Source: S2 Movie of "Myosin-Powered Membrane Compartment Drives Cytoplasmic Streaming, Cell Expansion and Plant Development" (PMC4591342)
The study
The authors overexpress fragments of myosin XI or of its membrane-anchored MyoB receptors in plant leaf cells, and measure how organelles, vesicles and an inert tracer particle move in the cytoplasm.

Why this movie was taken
It shows Golgi stacks in Nicotiana benthamiana leaf epidermal cells, 2 days after Agrobacterium infiltration. Green is NAG-GFP, a Golgi marker. Four panels, left to right, each with a different co-expressed protein: A, GUS (bacterial beta-glucuronidase, control); B, XI-K GTD (cargo-binding globular tail domain of myosin XI-K); C, MyoB1 DUF593; D, MyoB2 DUF593 (myosin-binding domains of the two receptors). Confocal imaging, 63x lens; 20 frames at 0.94 s per frame, about 18 s. Each field is given as 41.5 by 41.5 µm; the scale bar length is not stated. The coloured lines are most likely the tracks of individual objects drawn with the MTrackJ plugin; the colours are not explained. The file contains more frames than 20, so some are repeated or interpolated.

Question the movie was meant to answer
How do Golgi stacks move in cells expressing each of these four proteins?

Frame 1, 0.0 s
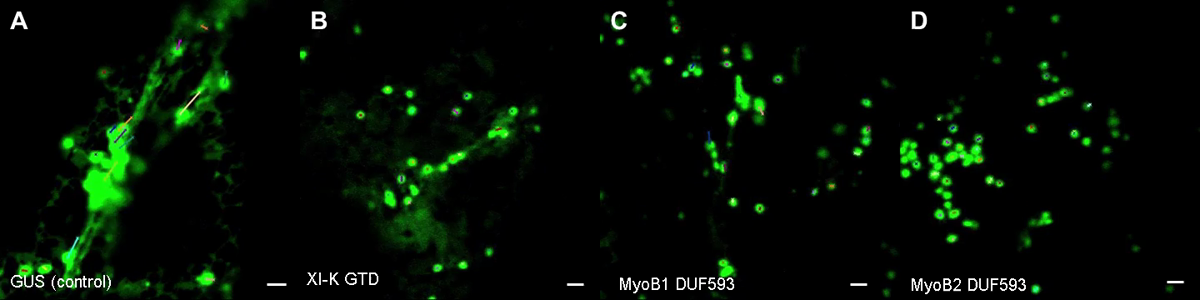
Golgi stacks in a leaf epidermal cell are small, separate organelles spread through the thin cytoplasm between the vacuole and the cell wall, and through strands of cytoplasm. From other work, they travel mainly along actin bundles, driven by myosin XI motors. The motor's globular tail (GTD) recognises cargo, and MyoB receptors, anchored in membranes, bind myosin through DUF593. Excess free GTD should compete with whole motors for receptors, and excess free DUF593 should occupy motor tails; either could uncouple motor from membrane. GUS controls for expressing a foreign protein.

In the GUS cell, NAG-GFP marks stacks crowded into a bright mass along a thick strand, probably a route built on actin bundles. It also fills a faint polygonal network, most likely ER, where this Golgi enzyme is made. Several tracks already span a few micrometres parallel to the strand, suggesting fast, directed transport, while stacks beside it carry only short marks. In the three fragment-expressing cells, stacks lie mostly as separate bodies, some in clusters or short rows, and most tracks are dots or very short lines. This fits weakened transport, but one frame cannot show motion, and the cells may simply differ in how their cytoplasm is arranged.

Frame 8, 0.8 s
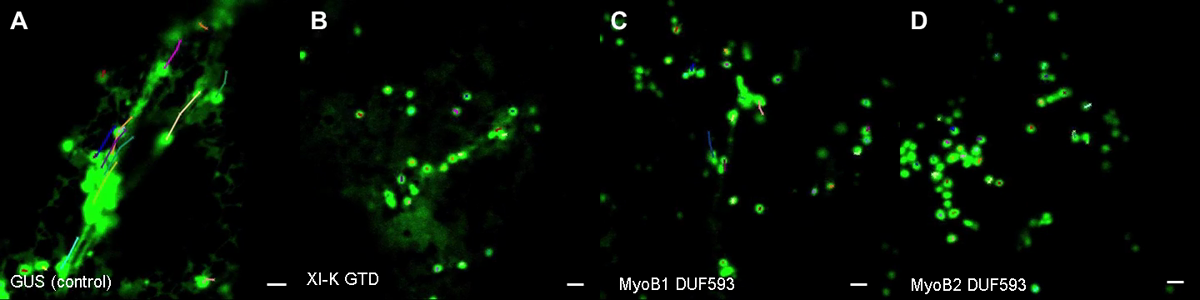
The GUS cell is carrying many Golgi stacks the same way along its strand, which supports active streaming. The stack beside the main strand advanced about 4 µm, and several in or near the crowded mass went about 3 to 4 µm, so roughly 3 to 4 µm/s if this is one 0.94 s acquisition step. The mass itself changed shape and shifted in the same direction, so it is at least partly moving cargo. Nearby stacks outside the strand barely moved, which argues against drift of the whole field. Myosin XI motors walking on similarly oriented actin filaments probably power this, but the nearly parallel tracks and their matching bends also fit stacks carried passively in a shared stream, or a shift of the strand itself.

With XI-K GTD, stacks stayed essentially in place, and with MyoB2 DUF593 they made only small displacements. One stack in the MyoB1 DUF593 cell moved about 2 µm, so transport there is not abolished.

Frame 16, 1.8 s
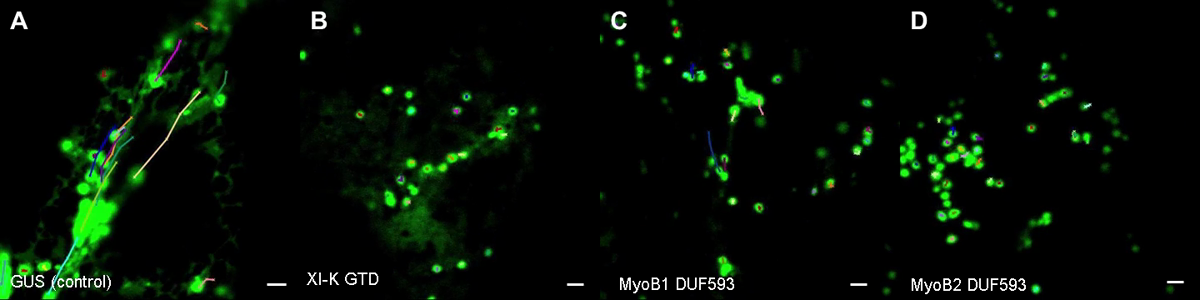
The control cell keeps streaming Golgi stacks the same way along its strand, now at clearly different speeds. In this step of about 0.94 s, the stack beside the main strand covered roughly 7 µm, those in the crowded mass about 4.5 µm, and several just behind it only 2 to 3 µm. The rear of the mass advanced and left separate stacks behind, so it is a temporary convoy rather than one body. A stack next to these tracks stayed put, as did others outside the strand, and at the cell's margin a bright group of stacks ran about 3 µm in the opposite direction. This weakens my earlier suggestion that the strand as a whole shifted. Differing motor engagement or actin tracks would probably produce such a spread, although sheared cytoplasmic flow could add to it.

XI-K GTD stacks again held their places, and most MyoB1 and MyoB2 DUF593 stacks scarcely shifted. The MyoB1 DUF593 stack that moved about 2 µm earlier covers about 2 µm again, close behind another stack, while one beside them has gone the other way. Its run is therefore sustained and directed, so this fragment leaves some transport intact.

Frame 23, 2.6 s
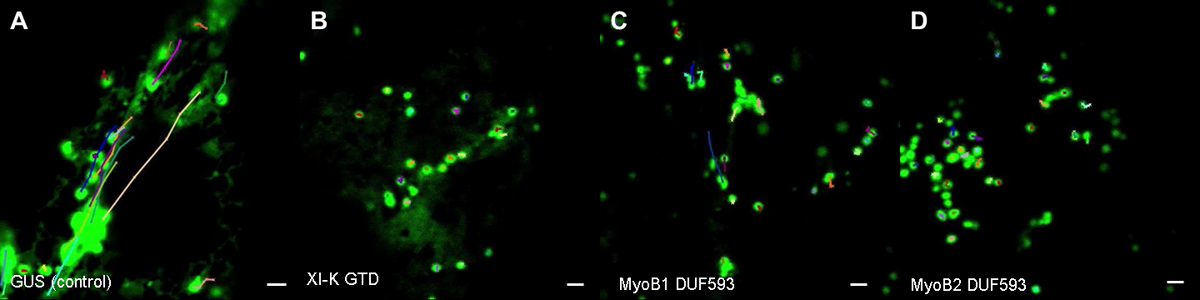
The GUS cell's stream continues, and its fastest Golgi stack catches up with the convoy: after another run of about 7 µm in this step, it reaches the flank of the crowded mass. A tracked stack within the mass slowed to about 3.5 µm, while leading stacks pushed ahead as a lobe. The convoy is thus both gathering stacks and stretching, as expected if each stack engages motors and actin differently, though uneven flow could also do this.

Just behind, stacks occupy nearly the same places as before despite tracks lengthening by 2 to 2.5 µm. They may be advancing in file, each replacing the next, or some tracks may have switched stacks, so my earlier speeds there are less certain.

The running MyoB1 DUF593 stack and the one just ahead of it continue the same way but slow to about 1.5 µm; some motor-driven transport probably survives. Most other stacks in the fragment-expressing cells only jiggle.

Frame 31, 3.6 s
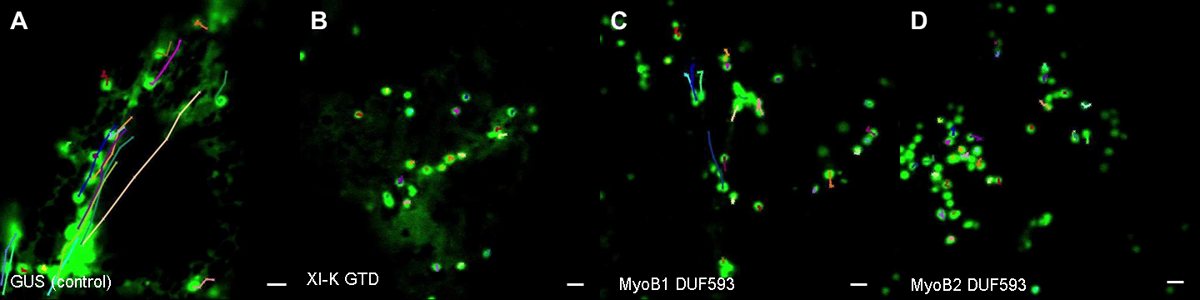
In the GUS cell, the convoy keeps streaming while Golgi stacks next to it stall, so transport is switching on and off stack by stack. The fastest stack slows from about 7 to 4.5 µm per step as it enters the mass, where other tracked stacks still cover about 3.5 µm. Just behind, stacks that had been advancing in file now move under 1 µm. They may have lost motor engagement or left the moving cytoplasm.

At the cell's margin, the group of stacks travelling in the opposite direction advances about 3 µm more. This argues further against drift of the whole field, and suggests an oppositely oriented actin route, or a neighbouring cell.

With MyoB1 DUF593, the earlier runner slows further to about 1 µm, ending a directed run that has lasted several steps, while neighbouring stacks elsewhere start together, moving about 2.5 µm the same way. Intermittent, directed transport therefore survives. XI-K GTD and MyoB2 DUF593 stacks still mostly jiggle.

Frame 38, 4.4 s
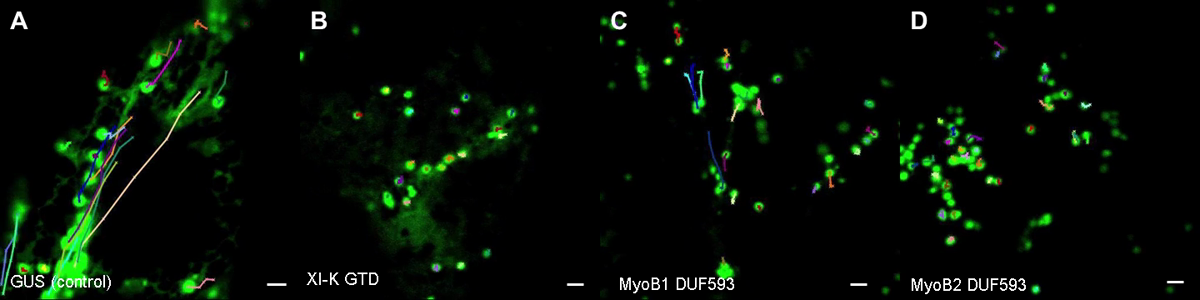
The GUS cell's convoy keeps streaming but more slowly. The fastest Golgi stack drops again, from about 4.5 to 3 µm in this step, now close to the roughly 2 to 2.5 µm covered by tracked neighbours. Stacks may be crowding on shared actin, or moving at the pace of the surrounding cytoplasm. The mass thins as stacks move on along the strand. The stalled file just behind remains stalled, moving under 1 µm, while one stack shifts about 1 µm sideways, away from the strand. This favours loss of productive attachment to the route, though motor detachment itself is invisible here.

At the margin, one tracked stack runs another 3 to 4 µm in the opposite direction, strengthening the case for an oppositely directed route.

With MyoB1 DUF593, the neighbouring stacks that started together continue the same way, but more slowly, about 1 to 1.5 µm. Stacks with XI-K GTD remain nearly fixed. Most with MyoB2 DUF593 do too, but one faint stack apart from the main cluster moves about 1 to 1.5 µm.

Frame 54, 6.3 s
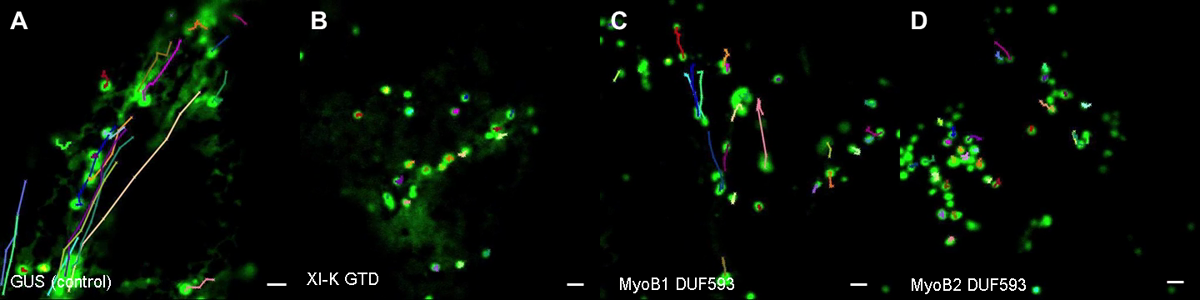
The GUS cell's convoy is streaming out of the imaged area while the stretch of strand upstream reloads, so traffic on this route comes in pulses. The rear of the mass recedes by about 2 µm and then 4 µm in two steps, while the stalled file just behind only wobbles, now even sideways. Upstream, a Golgi stack that had been moving about 1 to 2 µm per step surges about 3 µm, consistent with re-engaging motors or re-entering the flow. At the margin, an oppositely moving stack covers at least 4 µm more and fades from view, probably by leaving the focal plane.

In the MyoB1 DUF593 cell, two blurred stacks in file advance together by about 2.7 µm in one step, then slow to roughly 1 µm. The drawn track leaps more than 6 µm here, but it starts from a stack at the cluster above and lands on one of this pair, so it probably switched stacks. Short bursts thus survive with this fragment at the pace of the control's slower runs, well below its fastest. XI-K GTD stacks remain fixed, and MyoB2 DUF593 stacks still mostly jiggle.

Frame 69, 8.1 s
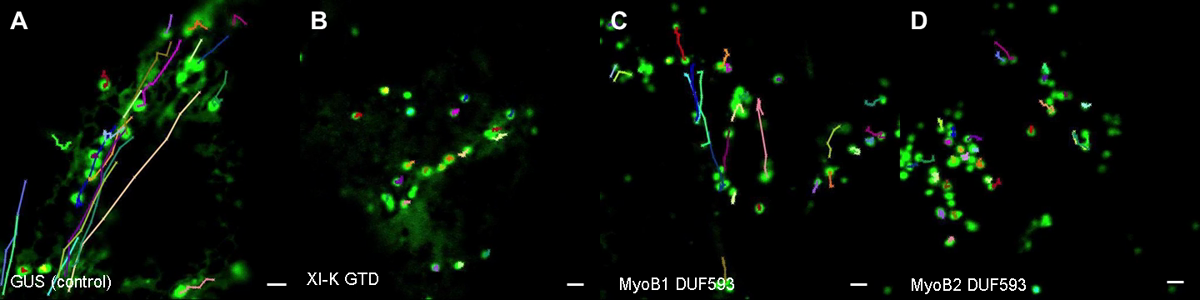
The GUS cell keeps switching transport on and off stack by stack, even where Golgi stacks lie side by side. The upstream stack that began surging runs about 4 µm in one step, passing a neighbour roughly 1 µm away that had itself run earlier and now creeps under 1 µm per step, finally sideways. It then slows to about 2 µm as it reaches the rear of the stalled file. A uniform stream would have carried both, so local motor engagement or attachment to actin is the likelier switch, though steep shear remains possible. Further upstream, another stack covers about 3.5 µm and catches a slower one moving about 1 µm per step, so a new cluster is gathering as the old convoy leaves.

With MyoB1 DUF593, one stack runs about 3 µm and then nearly halts, and a blurred one drifts the opposite way, while the earlier blurred pair has slowed to under 1 µm per step. XI-K GTD stacks stay fixed and MyoB2 DUF593 stacks mostly jiggle.

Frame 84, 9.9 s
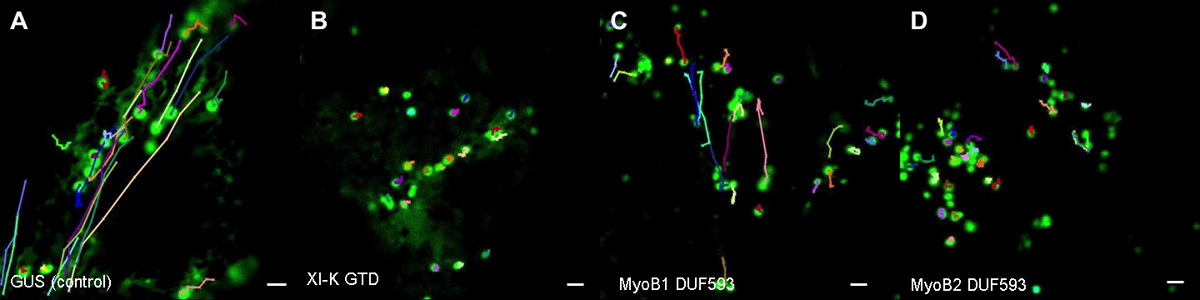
The GUS cell launches a second convoy: three Golgi stacks that were clumped together run in file along the vacuole-facing side of the strand, speeding up together. The two leaders cover about 4.5 µm and then 5.5 µm per step with nearly constant spacing, while the third lags at about 2.5 µm before matching them. Shared acceleration suggests something common to the group, such as one actin bundle or a moving stretch of cytoplasm, so switching stack by stack is not the whole story. The faint network, probably ER, changes from a loop beside the clump to strands drawn out behind it. In other plant cells Golgi and ER often move together, so they may be coupled here.

A stack about 3 µm from the passing convoy only creeps, and the stalled file stays put, so the moving lane is narrow.

With MyoB1 DUF593, one stack creeps about 1 to 1.5 µm per step toward a cluster. XI-K GTD stacks stay fixed, and MyoB2 DUF593 stacks mostly jiggle.

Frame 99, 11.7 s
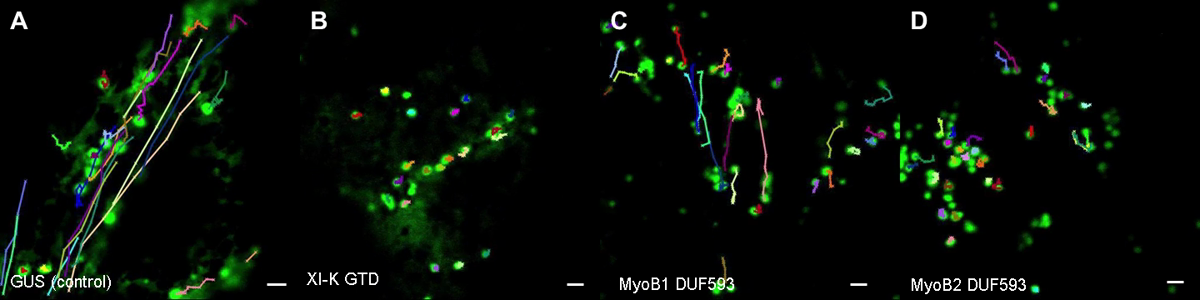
The GUS cell sustains the second convoy on the vacuole-facing side of its strand, but the three Golgi stacks are no longer moving in step. The leader covers about 6 and then 5 µm in two steps, while the one behind speeds up from about 5.5 to 6 µm and closes on it. The third slows from about 5 to 4.5 µm and fades, probably moving out of focus. Their shared launch did not lock them together, so each stack probably still has its own motor or actin engagement within a common lane, although uneven flow could also separate them.

The two leaders join the path taken by the first fast stack several seconds earlier. Such reuse suggests a stable guide, probably an actin bundle, while the stalled file just beside it holds its place.

Upstream, another stack advances about 2 µm per step as diffuse NAG-GFP, probably ER, gathers around it.

XI-K GTD stacks stay fixed, MyoB2 DUF593 stacks mostly jiggle, and MyoB1 DUF593 shows no new long run.

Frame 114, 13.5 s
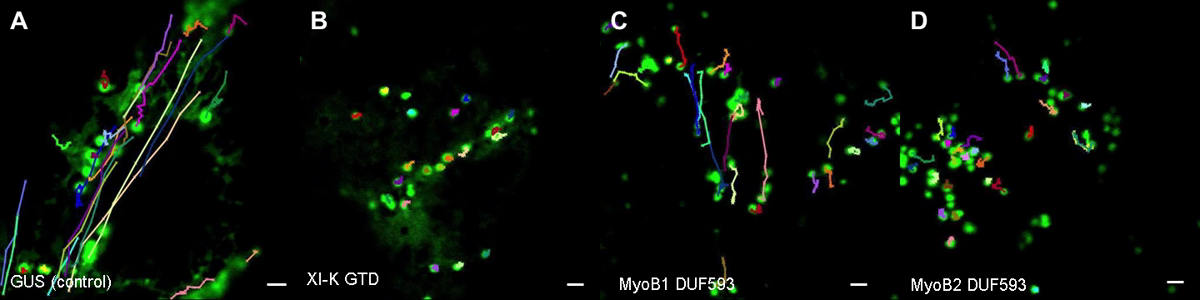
The GUS cell's second convoy bunches up as it runs into the lower part of the strand, so spacing between Golgi stacks keeps changing. A bright, untracked stack covers about 4.5 µm in the first step but only about 1 µm in the next, while the tracked stack behind it moves about 4.5 and then 4 µm and merges with it into one dense body. Another stack appears close behind, then advances about 2.5 µm. It may be the third convoy member back in focus, but that member would have had to cover nearly 7 µm in the first step, so it could equally be a different stack rising into focus.

Because the front slows before the rear, local crowding, a change in the actin route or weaker motor engagement there could cause the queue; loss of drive along the whole lane fits less well. The stalled file nearby still only wobbles, so the moving lane remains narrow.

Stacks with XI-K GTD stay fixed, and those with either DUF593 fragment mostly jiggle, with no new long runs.

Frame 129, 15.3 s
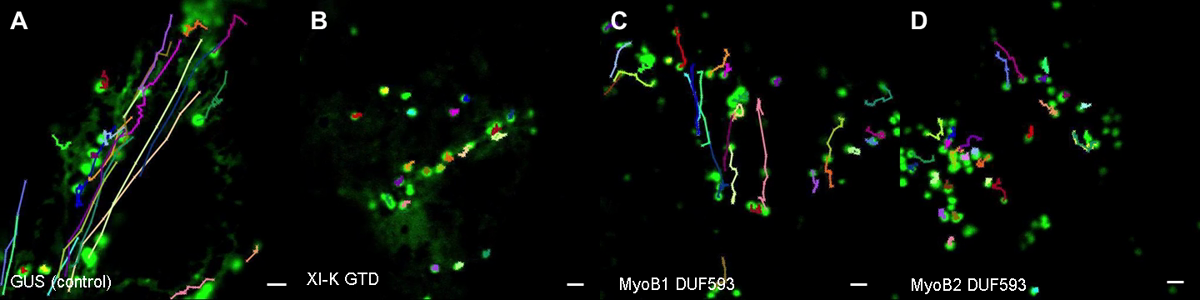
The GUS cell now turns over its traffic: the second convoy stalls while Golgi stacks that had been nearly idle upstream start moving. The dense body in the lower strand and the stack behind it advance only about 1 µm in two steps. This weakens my queue idea as a brief slowdown of the front alone, because the rear has now nearly stopped too; drive may be lost along that stretch.

Near the top of the strand, a stack that had barely moved runs about 3 µm in the second step, onto a path another stack used earlier. This again points to a persistent guide, probably an actin bundle. Beside the stalled file, a stack that ran early and then wobbled for many steps resumes at about 1.4 µm per step. Its long pause was therefore reversible, consistent with motors or actin being re-engaged, though local flow could have caught it.

XI-K GTD stacks stay fixed. With either DUF593 fragment, most jiggle and occasional stacks creep about 1 µm, but at least one MyoB1 DUF593 stack shifts about 2 µm in the second step, so its bursts have not ended.

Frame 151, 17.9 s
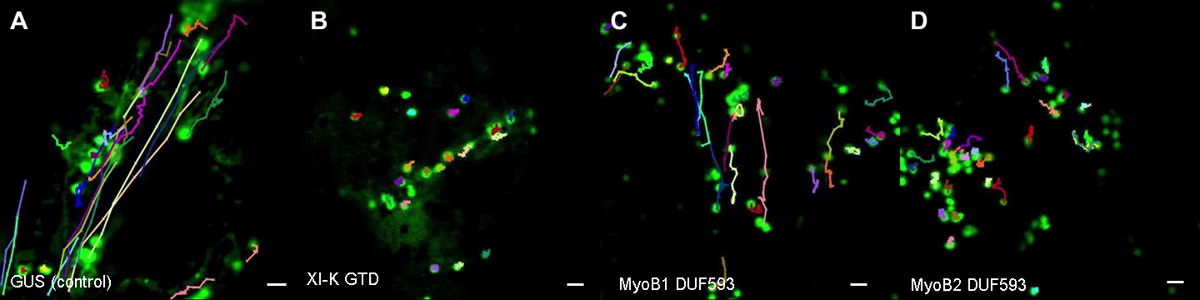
The GUS cell restarts transport upstream while its lower strand stays congested. A Golgi stack on the vacuole-facing side of the route, which jiggled for a long time before starting to creep, now covers about 2.6 µm in one step. The stack that had just begun running near the top of the strand adds about 2.7 µm, and another appears close behind it, probably released from the bright mass there. Below, the dense body barely advances as a trailing stack closes up. Drive is therefore local and reversible, consistent with stacks engaging and losing motors or actin. I called the moving lane narrow, but stacks to its side can be recruited too.

With MyoB1 DUF593, one stack shifts about 2 µm. XI-K GTD stacks stay fixed, and MyoB2 DUF593 stacks mostly jiggle. The last images repeat, so they show no real arrest.

Overall, the fragments suppress long, sustained runs, most strongly with XI-K GTD, as expected if they uncouple myosin from membranes. One cell per protein cannot exclude differences in cytoplasmic layout.

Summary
Golgi stacks are probably carried along actin bundles by force from myosin XI, but whether each stack has its own motors is open. A related receptor, MRF7, recruits XI-K to Golgi, whereas most MyoB receptors mark other moving bodies, so streaming may also drag stacks passively (PMC8514473). In the GUS cell, a crowded convoy streamed along one strand from 0 to about 6 s, its fastest stack covering about 7 µm per 0.94 s step. Stacks stalled beside it from 3.6 s, and stacks at the margin ran the opposite way from 1.8 s, so the motion was not drift. A second convoy launched near 9.9 s along a path used earlier, then bunched and stalled by 13.5 to 15.3 s while idle stacks upstream restarted. Transport was thus local, reversible and pulsed.

XI-K GTD stacks held their places throughout. MyoB2 DUF593 stacks mostly jiggled, a few creeping several micrometres. MyoB1 DUF593 stacks were mostly slow, but a few made directed runs of 2 to 3 µm per step, one from 0 to 3.6 s; the longest tracks reached about 8 to 11 µm. This fits fragments reducing myosin drive to different degrees, directly on Golgi or through streaming.

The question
The control's stacks make fast, directed, stop-and-go runs, some tracks reaching tens of micrometres. XI-K GTD stacks are nearly fixed, MyoB2 DUF593 stacks jiggle or creep, and MyoB1 DUF593 stacks are mostly slow with occasional directed runs. The movie shows this clearly for these four cells: no XI-K GTD or MyoB2 DUF593 stack exceeds 1.5 µm in a step, while many control and some MyoB1 DUF593 stacks do. Compare 0.0, 2.6, 6.3 and 17.9 s.

It only partly answers for the proteins in general, with one cell each. The study's companion movies, of MyoB1-GFP bodies and of inert tracer particles, show the same contrast: long runs in GUS, some with MyoB1 DUF593, almost none with the other two. But the control here has a thick strand the others lack, so layout could exaggerate the difference. Mechanism and exact ranking remain unproven.

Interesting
1. Control stacks about 1 µm apart could run or stall independently, and one resumed after many idle steps (8.1 and 15.3 s). Motor engagement may switch on single stacks. I am moderately sure; steep flow shear could mimic it, and the inert tracer, which should have no myosin receptor, also runs directionally in the companion GUS cell. Imaging Golgi, actin and tracer in one cell would separate these.

2. XI-K GTD stacks stayed lined up along a faint strand, ending about 0.6 µm from where they began, against about 1 µm with MyoB2 DUF593 (0.0 to 17.9 s). Without transport they may be tethered, perhaps to ER; optical tweezers show Golgi-ER tethers in Arabidopsis (PMC5853478). The confinement is clear, the tether here a guess. Displacement analysis in many cells, with actin depolymerised or the tether weakened, would test it.

3. The control's faint network, probably ER, was drawn into strands behind the second convoy (9.9 s), while the diffuse patch in the XI-K GTD cell stayed put. ER flow and Golgi movement may be coupled; recruiting myosin to ER speeds Golgi in N. benthamiana (PMC13680970). I have low confidence, since focus may differ; an independent ER marker imaged with the Golgi, with and without each fragment, would show which moves first.

